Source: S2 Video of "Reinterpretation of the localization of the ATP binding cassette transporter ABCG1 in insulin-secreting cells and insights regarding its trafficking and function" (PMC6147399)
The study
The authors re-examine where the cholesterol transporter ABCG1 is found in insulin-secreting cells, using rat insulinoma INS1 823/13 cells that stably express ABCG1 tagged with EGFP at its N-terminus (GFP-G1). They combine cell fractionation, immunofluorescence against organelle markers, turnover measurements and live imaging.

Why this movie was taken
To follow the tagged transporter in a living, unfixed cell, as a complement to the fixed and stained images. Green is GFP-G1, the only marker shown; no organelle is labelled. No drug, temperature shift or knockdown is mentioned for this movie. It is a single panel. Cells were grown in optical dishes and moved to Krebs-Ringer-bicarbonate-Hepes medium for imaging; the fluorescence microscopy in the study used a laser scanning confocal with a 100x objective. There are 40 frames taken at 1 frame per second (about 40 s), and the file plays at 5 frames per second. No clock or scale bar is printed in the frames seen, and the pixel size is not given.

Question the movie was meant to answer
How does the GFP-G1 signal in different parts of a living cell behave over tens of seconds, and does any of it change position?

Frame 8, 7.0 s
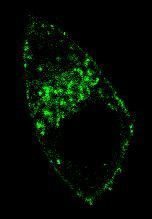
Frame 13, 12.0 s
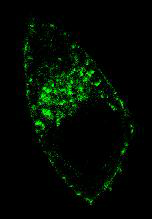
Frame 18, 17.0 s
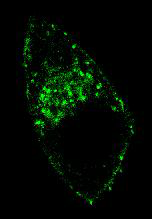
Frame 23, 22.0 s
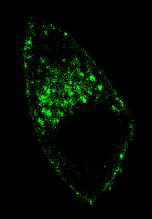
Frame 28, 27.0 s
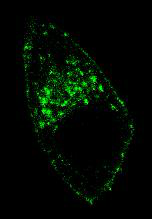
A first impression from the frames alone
One surface-associated GFP-G1 patch runs forward, pauses, reverses, then runs forward again until it meets a stationary patch. Seen: a bright patch advances toward the lower pole (fastest around 13-15 s), pauses, backs up by about 21-24 s, then runs forward again at 29-31 s and coincides with a patch that had hardly moved. Neighbouring patches and the lower pole hold position, so the cell is not drifting. Known: vesicles carrying opposing motors pause and reverse along one track. Inference: part of what looks like plasma-membrane ABCG1 may be vesicles travelling just beneath the membrane. That matters for deciding whether the transporter acts at the surface or in submembrane endosomes. A membrane cluster guided by cortical actin is the main alternative.

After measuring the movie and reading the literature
A cholesterol-pump spot shuttles along cell edge
In one living insulin-secreting cell, one bright spot of the cholesterol transporter ABCG1 ran along the cell edge, backed up, and ran on to a fixed patch, most likely as a small carrier just beneath the membrane, although the movie cannot prove that it was not in the membrane itself.

What could not be tested comes first: there is no membrane dye, organelle marker or drug in this movie, and the one depth test available did not separate the moving spot cleanly from fixed edge patches.

The transporter ABCG1 is found inside insulin-secreting cells and along their edge. The question was whether a bright edge spot really travels, and whether it lies in the membrane or beneath it. The motion is real: of six edge tracks linked automatically in this one cell, one reverses. It appears as an oblique line among fixed ones in a kymograph. It advances at 13-15 s, pauses, backs up 2.8 pixels at about 21-23 s, waits, and runs on at 29-31 s to a stationary patch. Two fixed neighbours moved 0.01 pixel or less over the reversal, and a third 0.28. The track scores above 300 frame-shuffled versions; frames 7-9 are its weak link. By my calibration from the bar in Fig 3B it covers about 2.8 um, peaking near 0.7 um/s.

The depth evidence leans inward without settling the matter. The spot's centre is inside the membrane at the same place in 31 of 31 frames, by 1.03 pixels. Against flanking membrane in the same frame the shift is 0.64 pixel, in 28 of 31 frames, but fixed patches lie anywhere from 1.2 pixels outward to 0.9 inward. The stronger case for a vesicle is the movement: fast runs between still pauses, with sudden appearance and loss. I put a vesicle just under the membrane at about 0.7 and a cluster in the membrane at 0.2. Motors, track and identity are untested. After overlapping the fixed patch the spot is gone in one frame and the patch is no brighter than before.

The paper uses this movie to show traffic toward and away from the periphery and calls the puncta endocytic vesicles. Fig 3B leaves out this flank; the other main figures hold no live tracking. ABCG1 vesicles beneath the surface that contact the membrane were already reported in HeLa cells, and lateral runs under the membrane are known for insulin granules and GLUT4 vesicles. What remains new is one measured back-and-forth run along the edge, in one INS1 cell, not repeated in the other movie.

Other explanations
1) ABCG1 cluster in the membrane guided by cortical actin, about 0.2. For: keeps within about 2.7 px of the membrane line for 30 s; static edge patches scatter as far from the line. Against: abrupt 0.5-0.7 um steps with still pauses; sudden appearance and loss. A sloping membrane is not excluded.
2) Spots brightening in turn or noise, about 0.05. Against: intermediate positions; score above all 300 shuffles. The f7-9 link is the weak point.
3) Drift, under 0.02. Against: fixed neighbours.
4) LC3-positive, overexpression-related punctum: a vesicle subtype, cannot tell here.
5) Fusion with or delivery to the patch: no lasting gain; rapid spread after fusion, onward movement or loss of focus cannot be separated.

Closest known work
Nearest: PMC4280511 (opened): ABCG1-GFP in HeLa, time-lapse at 1 frame/s; subsurface ABCG1 vesicles shuttle between perinuclear endosomes and the surface and contact the membrane. Left as new: edge-parallel run, reversal and resumed run, with numbers, for one spot in an INS1 cell.
PMC6147399 (source, opened): same movie, toward/away traffic only.
PMC4195697 (opened): insulin granules within 150 nm of the INS-1 membrane make directed runs and pauses; different cargo.
PMC3423385 (opened): GLUT4 vesicles move over 1 um laterally along microtubules under the adipocyte membrane, some changing direction; different cargo and cell.
PMC9845747 and PMC4280515 (search results only, not opened): review of bidirectional, stop-and-go endosome motion; ABCG1-GFP at plasma membrane and late endosomes.

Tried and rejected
A simple peak tracker jumped to a static spot at f8-9; replaced. The first depth estimate was open to clipping bias and redone with Gaussian fits; its static-patch placebo was self-referential, so a flanking-membrane test was run, which roughly halved the offset and showed static patches scattering as widely. The patch at 70 px could not be fitted reliably there (SD 1.8 px). Lasting merger with the patch was not supported. Steady diffusion was only borderline rejected.

